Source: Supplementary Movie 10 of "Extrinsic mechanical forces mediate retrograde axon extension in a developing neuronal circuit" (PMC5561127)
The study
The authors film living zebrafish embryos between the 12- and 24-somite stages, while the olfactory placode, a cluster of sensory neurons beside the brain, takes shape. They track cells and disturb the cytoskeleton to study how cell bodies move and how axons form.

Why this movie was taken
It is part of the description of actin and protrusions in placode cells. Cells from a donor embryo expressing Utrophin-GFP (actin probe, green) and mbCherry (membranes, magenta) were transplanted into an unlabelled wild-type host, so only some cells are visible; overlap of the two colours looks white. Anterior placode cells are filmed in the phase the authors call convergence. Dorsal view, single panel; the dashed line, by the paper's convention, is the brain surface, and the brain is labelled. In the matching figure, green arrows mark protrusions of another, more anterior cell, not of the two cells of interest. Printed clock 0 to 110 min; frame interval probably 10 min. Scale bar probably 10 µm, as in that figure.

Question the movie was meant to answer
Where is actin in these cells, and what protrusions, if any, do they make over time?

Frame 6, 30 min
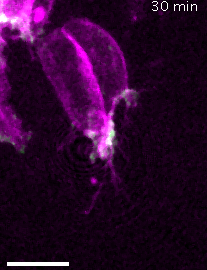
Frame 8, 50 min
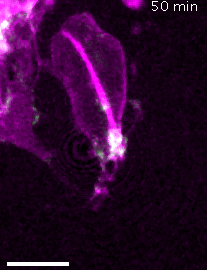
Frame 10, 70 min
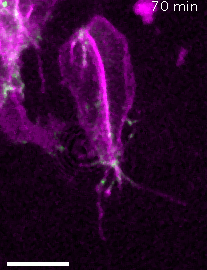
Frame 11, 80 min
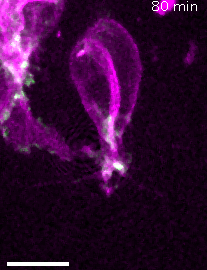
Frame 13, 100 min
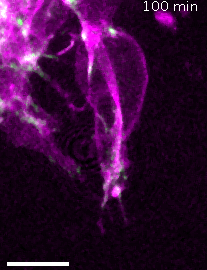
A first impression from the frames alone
The actin-rich cell ends advance to a persistent swelling and then extend past it. Seen: a bead on a process at 20 min is probably the one that lies isolated at 30 and 40 min after the shaft is lost from view. From 50 min it keeps nearly the same anteroposterior position. The gap to the actin-rich base is roughly 5-6 µm at 50 min, narrows through 70-90 min and is closed by 100 min, when the swelling gains Utrophin-GFP; by 110 min actin-containing processes fork beyond it. Meanwhile it slides laterally with the pair, so it appears linked to the cells. Inference: it could be an adhesion or anchor point laid down by an early process, with the cell end later growing toward it. That would give a route from exploratory process to anchored axon tip. A clinging fragment is the main alternative.

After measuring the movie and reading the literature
A membrane bead ahead of migrating nose-placode cells
In one pair of migrating zebrafish placode cells, a roughly one-micrometre membrane bead stays ahead until the actin-rich front reaches it and passes it, but one slow projected movie cannot tell an anchor point from a membrane swelling or a clinging fragment.

This rests on one bead beside one pair of cells. The tests that would settle its nature (z-stacks, adhesion marker, ablation) cannot be run on this movie.

Placode cells that converge along the brain send out thin processes at their front. In this pair a membrane-bright bead about 1 µm wide appears on such a process at 20 min, stands as an isolated sphere at 30 and 40 min, and in all 7 frames from 50 to 110 min keeps its anteroposterior position within 0.55 µm. Meanwhile the actin-rich base closes a gap of about 5 µm: 4.2-4.5 at 60 min, about 2.5 at 80-90, none at 100 by the main measures, although a stricter actin threshold still leaves about 3 µm. Actin beyond the bead's row is detected only at 100 and 110 min, 2 of 10 frames. That order of events is as the first reader wrote.

Several measurements speak against more. Membrane processes reached past the bead at 10, 20, 40, 50, 60 and 70 min, before the base arrived; only their actin is late. The bead does not step with the cells: it shifts 4.0 µm laterally from 50 to 110 min against 1.0-2.9 µm, with step correlations near zero or negative. Actin comes and goes at the bead at 50 and 70 min before peaking at 100. Its red signal doubles at 100 min even relative to the junction; merging, or overlap in a 20 µm projection, could do this. At 30-40 min the path joining it to the cells is barely above background.

The likeliest reading is a swelling on or beside leading filopodia (about 50%), with a clinging fragment close behind (about 35%): in Movie 11 a GFP-poor bead stays near a cell's rear for about 80 min. An anchor that seeds the axon tip is possible (about 10%) but its cause and function are untested, and Movie 7, the one fair comparison, shows no obvious repeat.

The paper marks this cluster and the final fork as filopodia in Fig. 6e and says contacts with the brain are dynamic and stabilise later; Fig. 3e shows actin at tips later. Its review leaves the anchor open. Beads of this size are known as migrasome precursors, on retraction fibres. What is left is one tracked example of low interest.

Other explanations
1. Clinging or partly engulfed cell fragment, about 35%. For: round, mbCherry-bright, no Utrophin-GFP at 20-40 min and almost none at 60 and 90; isolated at 30-40 min; magenta debris elsewhere in the field; in Movie 11 one GFP-poor bead, about 2-3 µm, G/R 0-0.035, stays near a cell's rear for about 80 min (one weak frame). Against: on a process at 20 min; GFP at 50, 70 and 100 min, unless from overlying filopodia.

2. Adhesion or anchor point that guides the cell end (first reader's idea), about 10%. For: stable anteroposterior position over 7 frames while the base closes in; actin gained at 100 min; actin-containing processes beyond it only after that (2 of 10 frames). Against: 4 µm lateral shift, more than the cells; shifts of 1.2-1.9 µm before 50 min; membrane processes pass it earlier without it; n=1, no adhesion or tension marker, no ablation. The timing fits equally well a front that simply advances past the bead's position.

3. Different objects joined by eye (crossing or looping filopodia in the projection), about 5% as the whole account, but likely for some steps, especially 40 to 50 and 90 to 100 min.

Migrasome-like vesicle is a subtype of the best explanation: size fits, but no tetraspanin marker, and it lies ahead of, not behind, the cells.

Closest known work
Nearest: PMC5561127 (source; passages, Figs 3 and 6 opened). Same cells; dynamic filopodia and brain contacts that later stabilise. Left as new: only the tracking of one bead and the timing of actin reaching and passing it, in one pair.

PMC11666240 (passages opened): same system; axon-tip attachment persists in laminin gamma1 mutants, anchor unknown; no early bead in the passages read.

PMC9950420 and PMC10698254 (passages opened): swellings on retraction fibres that become migrasomes, 0.5-3 µm, also in zebrafish gastrulae; same size and bead form, but retraction fibres and tetraspanin markers.

PMC8714070 (abstract passage opened): axonal branches from filopodia persist in cultured mouse neurons; process to stable branch, no bead.

PMC6400498 (search abstract only): C. elegans dendrite tips attached and carried; general attach-and-extend case.

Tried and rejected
Linked because it slides with the pair: dropped, steps do not correlate. All growth past the bead is late: rejected for membrane, upheld for actin. Brightening as a display change: rejected, it persists relative to the junction. Full isolation early: path test marginal at 30-40 min, clear at 20 min. One base value at 50 min picked the bead row and one green value at 80 min picked the wrong component (6.6 µm); both discarded. The automated blob finder found only this bead and one taper spot, so it gave no debris statistics. Movie 11 bead tracking has one weak frame (20 min) and its scale was read from the image.

